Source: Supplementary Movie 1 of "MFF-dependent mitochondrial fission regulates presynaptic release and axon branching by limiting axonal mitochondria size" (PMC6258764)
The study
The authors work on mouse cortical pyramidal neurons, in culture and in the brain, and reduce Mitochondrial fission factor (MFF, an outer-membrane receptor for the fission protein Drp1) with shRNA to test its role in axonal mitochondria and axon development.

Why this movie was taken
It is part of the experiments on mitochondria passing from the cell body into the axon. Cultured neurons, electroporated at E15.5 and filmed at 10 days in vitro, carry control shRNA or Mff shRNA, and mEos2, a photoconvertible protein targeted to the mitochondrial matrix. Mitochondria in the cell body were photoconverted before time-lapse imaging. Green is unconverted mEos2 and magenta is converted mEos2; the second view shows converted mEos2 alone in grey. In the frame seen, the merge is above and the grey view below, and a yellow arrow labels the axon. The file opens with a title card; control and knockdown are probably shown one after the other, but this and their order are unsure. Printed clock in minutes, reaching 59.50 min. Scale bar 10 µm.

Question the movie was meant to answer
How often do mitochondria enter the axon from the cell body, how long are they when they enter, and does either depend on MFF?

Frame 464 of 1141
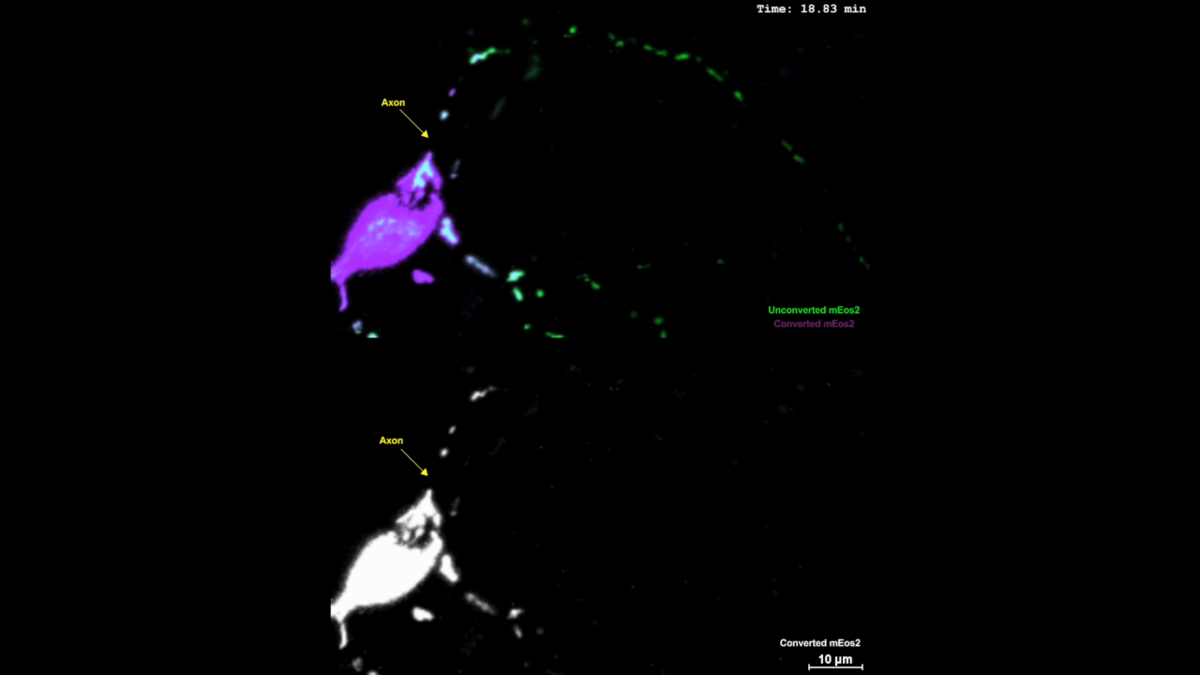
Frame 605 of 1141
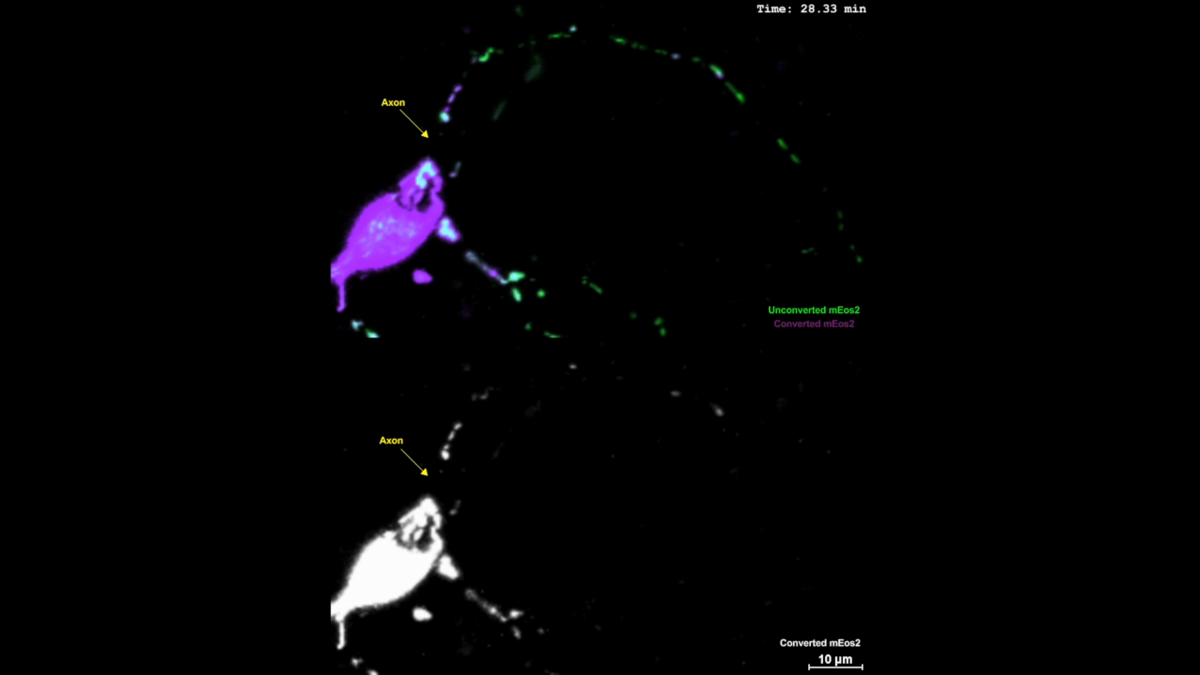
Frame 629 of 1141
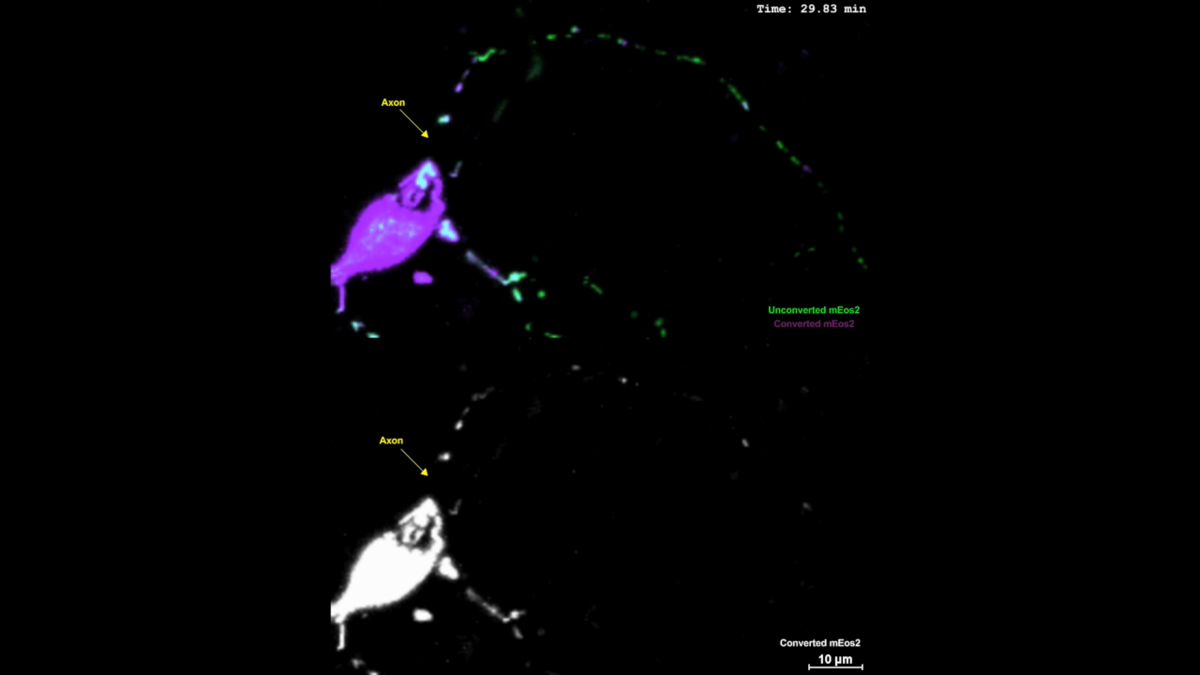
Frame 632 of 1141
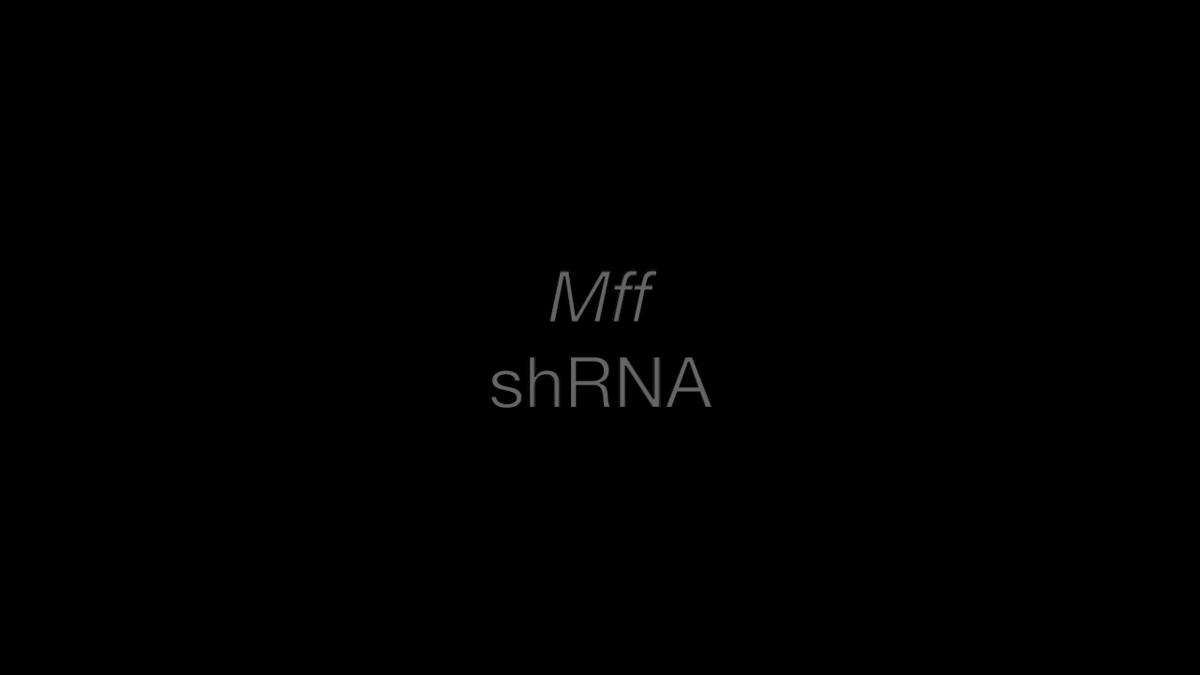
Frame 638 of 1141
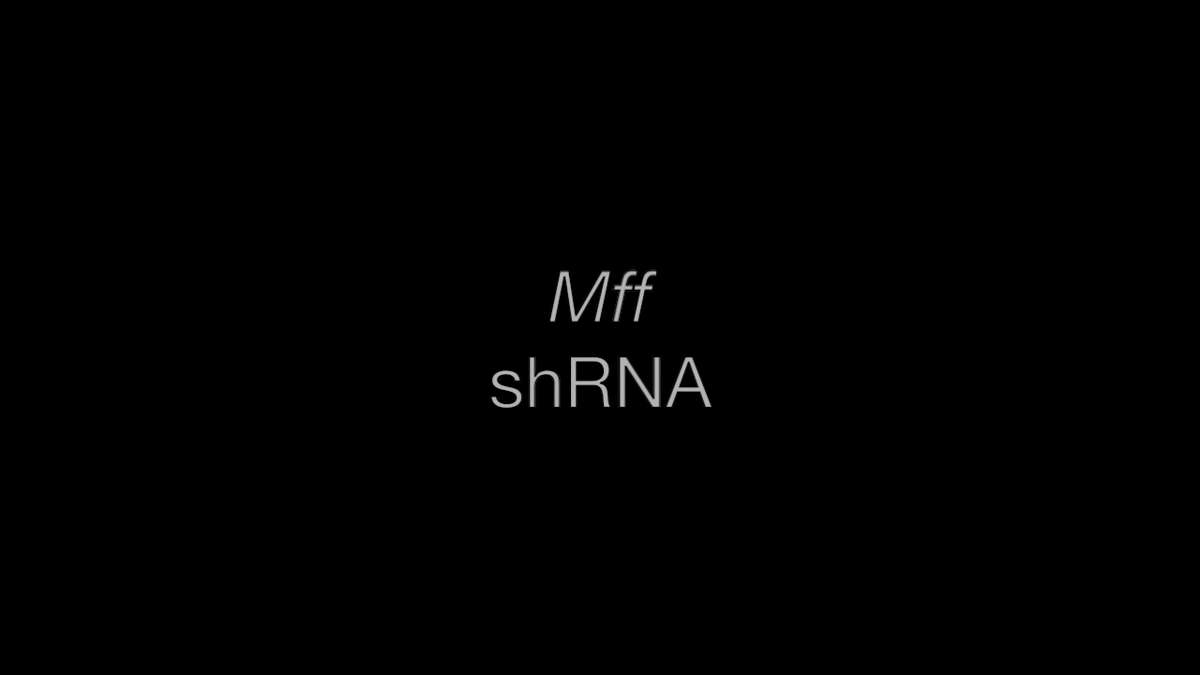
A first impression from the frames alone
When a moving mitochondrion separates, the leading part travels and the trailing part stays, with or without full MFF. Seen: in control, the first newcomer narrows and separates near 17.5 min; its front runs on while the rear stays put. In the knockdown, a long converted thread draws out at about 29.5-31 min and leaves a compact bright unit that remains for the rest of the movie. An earlier newcomer stretched into a thread, and a compact converted body remained at a resident as a dim thread moved on. Inference: kinesin pulling the front against an anchored rear may produce an asymmetric separation, giving one docked and one motile organelle, and may substitute for some MFF-dependent cutting. Motor-driven thinning of mitochondria is known elsewhere; a consistent front-moves, rear-docks outcome at axon entry is not covered by the background. Only three cases, and each could be two organelles travelling in tandem.

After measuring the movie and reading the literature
Entering mitochondria sometimes leave pieces in the axon
In two filmed neurons, three of five bright mitochondria followed out of the cell body left material parked in the axon while a front part travelled on, but the three cases differ in kind, one may be ordinary fusion with a resident, and the sample is too small to make a rule.

First, the limits. No motor, anchor, outer membrane or Drp1 was imaged, so the proposed mechanism is untested. There is one neuron per condition.

Of five bright mitochondria followed out of the cell body, three left material in the axon while a front part travelled on: one of two in control, two of three with Mff shRNA. The three are not one event seen three times.

In the control, a newcomer that had almost halted separates between frames 441 and 445. Its signal before was 11,814 (s.d. 997); the parts total 10,954 at first and 9,297 one frame later. The front soon joins the next resident, and the rear keeps its place until another newcomer reaches it near frame 611. This is probably fission, although a green mitochondrion passes just then and two abutting organelles remain possible.

In the knockdown near 29-31 min, a thread continuous with the soma detaches at its base, its rear moves several micrometres and rounds up, and a dim thread leaves ahead. The ball then stays, at stable brightness, almost to the end. Its rear travelled before it docked.

The third case is fusion followed by departure. An unconverted dot is already there; its converted signal rises from under 1,000 to about 11,000 and its green nearly doubles while a thread moves on. A later, compact newcomer crosses the same dot and leaves nothing.

Evidence against a rule: two of five newcomers left nothing; in the control resident cluster one piece goes outward and another runs back towards the soma, though several organelles may overlap there; in Movie 3 a knockdown thread passes a dot and both its ends move on. Movie 2 offers one further control case with one part leaving, with unknown soma side. Also, in a narrow axon the part that leaves outward from a halted partner must be the leading one.

The paper's text, where read, does not discuss this, but Supplementary Fig. 3c apparently shows the second event and Fig. 3b a similar control fission. The authors told reviewers that fission is certain only after two-colour fusion. Exchange between moving and stationary axonal mitochondria is known (PMC4705540; PMC8216566). The nearest paper, PMC10998583, shows force-drawn tubules separating from a body, strongly reduced by MFF knockdown, which argues against pulling as a bypass.

What remains is a small new setting for known behaviour: one direct knockdown case in which entry leaves a lasting compact resident. Faster imaging, an outer-membrane marker and a count of all entries would decide.

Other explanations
1. Two organelles in tandem or passing: A about 0.3 (two lobes earlier, a passage at the split, against over 2 min as one smooth body); B about 0.25 (looks continuous, but at 30 s sampling, and a pale tubule already lay at 500,301 px); C about 0.1 (lasting transfer, with a non-transferring passage as control).
2. No scission, only thinning to a matrix-poor bridge: about 0.2 for B; a matrix label cannot decide.
3. A general rule, front travels and rear docks, from kinesin against an anchor: about 0.12. Against: 2 of 5 newcomers left nothing, the rear moved in B, C started from a resident, a piece of the control cluster ran retrograde, and in Movie 3 both thread ends moved on.
4. Display artefact: under 0.05; duplicates removed and bodies persist, though saturation makes intensity fractions in B and C approximate.

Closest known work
Nearest: PMC10998583 (opened). A thin tubule is pulled from a mitochondrial body by tensile force and disconnects; 6-14% of spontaneous fissions. Same: a bulky body and a departing thin tubule (Event B). Different: the experiments read are in COS-7 cells, not axon entry; MFF knockdown cut force-triggered fission to 4.5 from 46.2 (x10^-3 per min per µm2), against the idea that pulling bypasses MFF.
PMC4705540 (opened): Drosophila axons; 27 of 35 fusion/fission events were between stationary and moving mitochondria, including combined fusion and fission. Same class as C, partly A; different: not at entry, no statement on which product moves in the passages read.
PMC8216566 (opened): model of exchange between motile and stationary axonal mitochondria by kiss-and-run or by stopping and restarting. Same concept as C; theory.
PMC7478960 (opened): KIF5B-driven tubulation, described as independent of fission and fusion. Same: motor-drawn tubules; different: extension in networks, no docking.
PMC3359327 (abstract only): fusion-then-fission in HeLa and MEF.
PMC6258764 (source, opened).
Left as new: only the setting, a somatic mitochondrion leaving a compact resident as it enters the axon under Mff shRNA (2 of 3 bright newcomers, one neuron).

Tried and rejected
Treating the three cases as one class: rejected, C adds signal to a pre-existing resident and B's rear moved. Overlap only for C: rejected by the non-transferring passage. Duplicated frames: removed, events persist. The control cluster as a clean refutation: weakened after viewing every distinct frame from 455 to 511, because it may hold several organelles. Kymographs as the sole test: the control path has a gap at about 39-46 µm, so components and raw frames were used. The component table for C also picked up on-screen text; only entries on the axon were used. Whether B's ball absorbed the earlier tubule: green/converted ratio 0.25, against 0.28 for a soma stub and about 0.6-0.9 for the tubule, gives no clear sign, and saturation leaves it open. Count of faint entries and of all resident separations: not made.

